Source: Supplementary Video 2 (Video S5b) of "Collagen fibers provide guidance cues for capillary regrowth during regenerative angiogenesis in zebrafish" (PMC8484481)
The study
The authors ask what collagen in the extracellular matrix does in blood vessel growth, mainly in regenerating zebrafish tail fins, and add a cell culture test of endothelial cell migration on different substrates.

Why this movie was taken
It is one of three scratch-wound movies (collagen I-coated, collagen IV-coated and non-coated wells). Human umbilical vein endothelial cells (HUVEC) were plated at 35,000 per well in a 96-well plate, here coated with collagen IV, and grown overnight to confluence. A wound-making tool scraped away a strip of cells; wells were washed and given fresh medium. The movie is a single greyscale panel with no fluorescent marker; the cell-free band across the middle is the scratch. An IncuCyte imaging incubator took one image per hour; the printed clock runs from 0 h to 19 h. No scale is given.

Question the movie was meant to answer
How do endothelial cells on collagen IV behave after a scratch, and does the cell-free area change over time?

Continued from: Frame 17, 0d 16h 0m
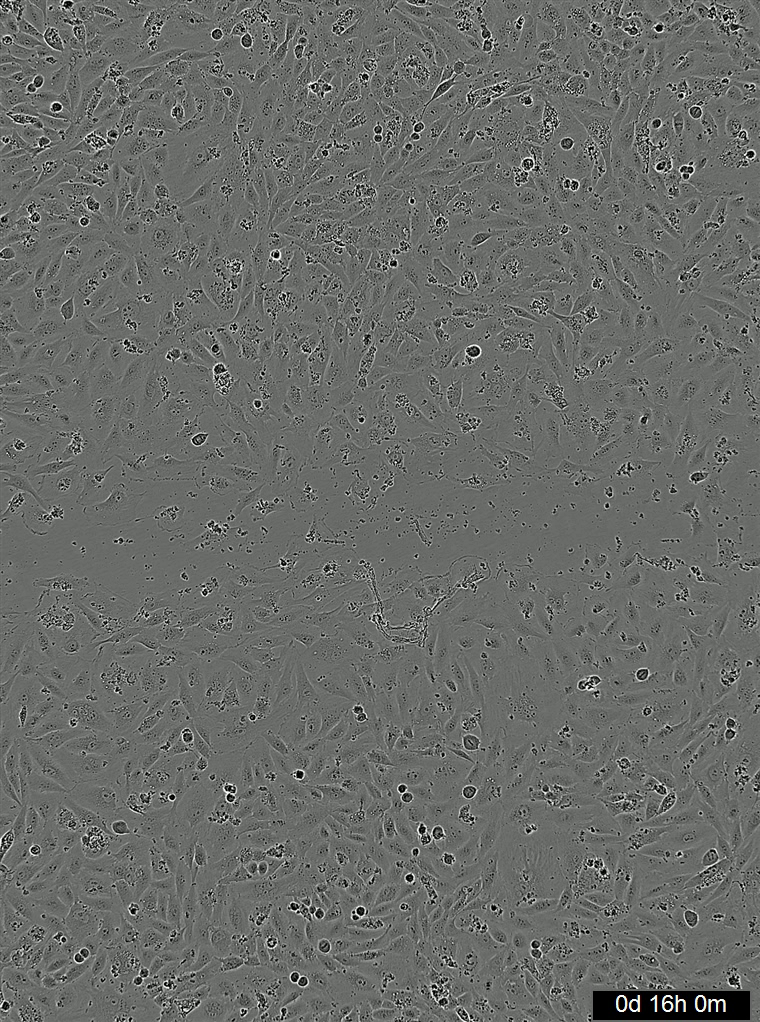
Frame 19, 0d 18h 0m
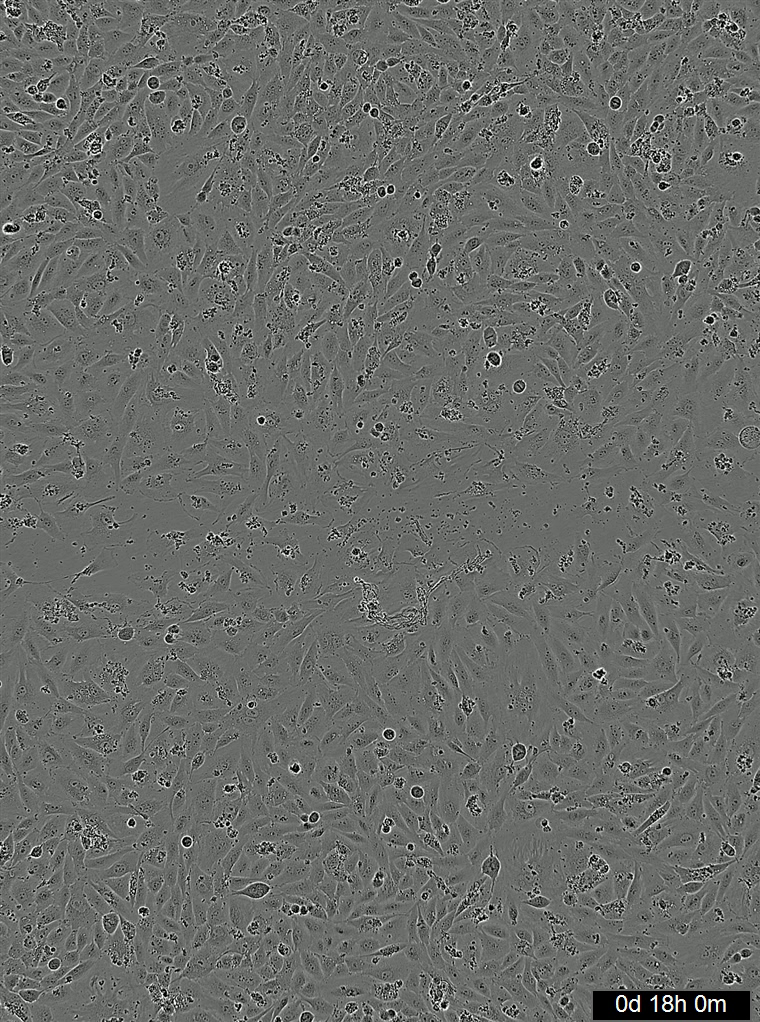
The two endothelial sheets are now close to meeting in places, but closure is uneven. Leaders from opposite sides lie within roughly a cell length near the debris and along one end of the scratch, while an open strip remains at the other end. There, the opposite front sends out angular, pointed cells rather than one broad edge. Where leaders touch, contact inhibition should suppress Rac-driven protrusion and new cadherin junctions could form, but thin edges here cannot confirm joining.

Between hours 17 and 18 one arm of the curled debris buckled into a short, crumpled clump, and the base shifted toward the gap with the cells around it, while the arm that had swung stayed extended. Recoil or detachment is possible, but actomyosin traction probably did this, which strengthens the idea that cells remodel material in their path.

Deep in the straighter-edged sheet, a cell beside the very flat cell is dividing. It was spread and angular with one nucleus at hour 16, contracted to a smooth teardrop at hour 17, and is two touching bodies at hour 18, one round and one tapering along the old tail. Human endothelial cells in flat culture usually round up fully at metaphase (PMC7619237), so the hourly images may have missed that stage. Farther along this sheet, another round cell at hour 17 is replaced by two parallel cells, a likely second division.

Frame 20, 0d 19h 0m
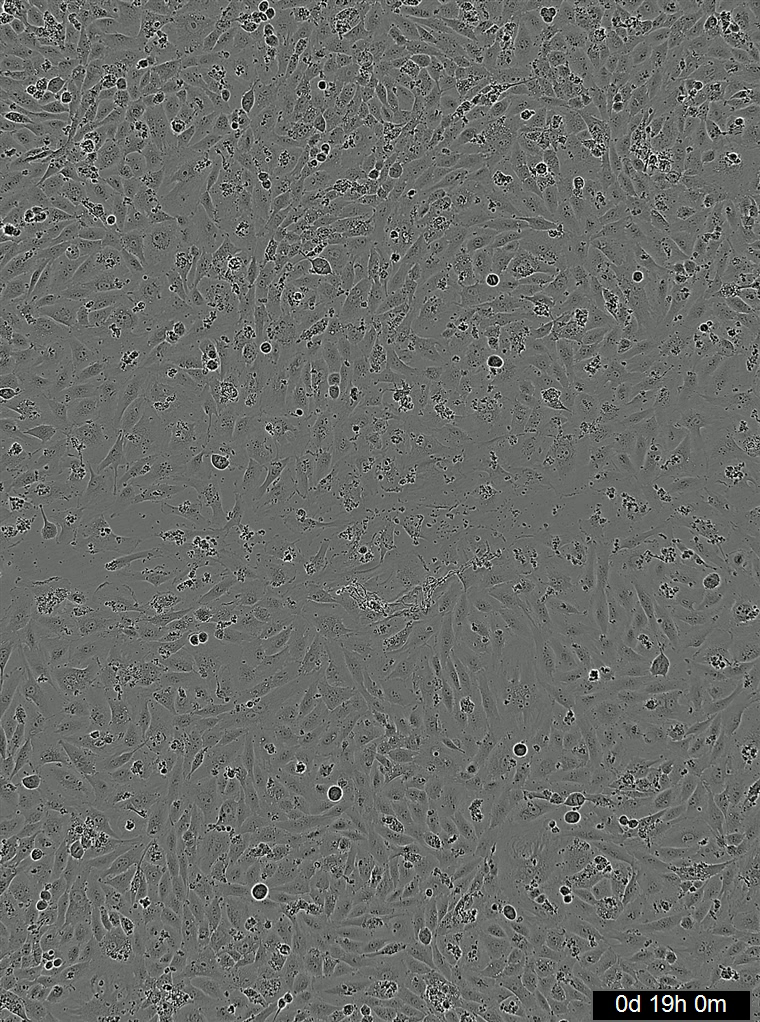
The endothelial sheets have nearly closed the scratch by the last hour, but not fully: fronts are hard to separate around the debris, while a bare pocket persists at the end that was open before. There, the opposite front's angular leader has drawn itself into a strip along the gap, so turning sideways delays closure. The cell-free area has therefore shrunk through migration and spreading, with a contribution from division that is visible but not measured. Attributing the rate to collagen IV requires the other wells.

Deep in the straighter-edged sheet, the two touching bodies beside the very flat cell have separated into two slim spread cells lying end to end, which completes that division.

Behind the opposite front, a smooth teardrop cell has withdrawn its tail and become a sphere in almost the same place. Adhesion loss and cortical actomyosin tension probably drive this; mitotic entry is likely, since a similar teardrop in the other sheet has just divided, but this cell has not yet cleaved. Nearer the gap, a neat pair of round cells could be daughters or loose cells.

The crumpled arm of the debris has splayed out again and tipped sideways along the gap, while its base is drawn farther outward. Continued pulling by cells fits this better than passive settling.

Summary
Human umbilical vein endothelial cells closed most of a scratch as two loose sheets, led by individually outlined edge cells. At 0 h the margins were largely unprotruded. By 1 h edge cells had extended lamellipodia and narrow gaps behind them had filled. From 3 h cell bodies followed, and both fronts advanced fairly steadily. Read by eye, the strip was about four-fifths of its starting width at 5 h, two-fifths at 11 h and one-quarter at 14 h. Some leaders separated from followers from 7 h and kept migrating, so towing by a sheet was not essential. By 18–19 h the fronts were hard to separate around the debris, but a bare pocket remained at one end.

Cells also divided. One behind the opposite front was cut in two at 7 h and had flattened as a pair by 8 h; one deep in the straighter-edged sheet contracted at 17 h, was two bodies at 18 h and two spread cells at 19 h. Several other rounded cells gave likely pairs, while some shrank or stayed round, which fits death or detachment.

From other work, loss of neighbours favours Rac-driven actin protrusion, integrin adhesions supply traction, actomyosin brings up the rear, and VE-cadherin junctions let leaders pull followers (PMC8110786). None was labelled here.

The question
Partly answered. The cell-free area clearly shrinks: compare 0, 5, 11, 14 and 19 h. Both margins contribute, by spreading first (0–1 h) and then by migration, with leaders, loosely attached followers and some detached cells. Division occurs, but its share is unmeasured. Closure is nearly complete but uneven at 19 h, and joining of the two sheets cannot be confirmed because cell edges are thin and junctions unlabelled.

This movie alone cannot show that collagen IV caused or changed this behaviour. Its 19 h length matches the closure time that the supplement gives for collagen IV, which supports the match. At 11 h, by eye, about one-third of the gap remains in the clip matched to collagen I, two-fifths here and three-fifths in the one matched to uncoated wells. That order fits a substrate effect, but each is one well, the uncoated one starts with more clumped, rounded cells, and scraping may have altered the coatings. Measured areas from replicate wells matched for density are needed.

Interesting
1. Detached cells kept a heading without followers. One moved obliquely at nearly the same angle from 7 to 11 h; two others shared its sideways bias until about 9 h, but another went straight outward and one of the two had turned outward by 10–11 h. Persistence: fairly sure; shared guidance, perhaps by scrape marks: doubtful. Track cells at minute intervals, rotate the scratch direction, and compare scraped gaps with gaps left by removable barriers.

2. Cells seem to rearrange debris. A particle row built up along a straight line, perhaps a tool groove, then broke up by 16 h, going earlier where leaders first crossed. One arm of the curled debris swung outward by 16 h, and the other crumpled at 18 h and splayed sideways at 19 h. Traction could do this, and might likewise remodel matrix. Movement: confident; cause: moderate. Add fluorescent beads or labelled collagen, with and without the myosin inhibitor blebbistatin.

3. One very flat cell deep in the straighter-edged sheet is present from 0 to 19 h, its nucleus shifting by only about a cell length or less while neighbours rearranged and one beside it divided. It may be senescent or unusually adherent, locally resisting flow. Near-immobility: sure; identity: speculative. Stain for senescence-associated β-galactosidase, p21 and focal adhesions, then relate staining to neighbour tracks.

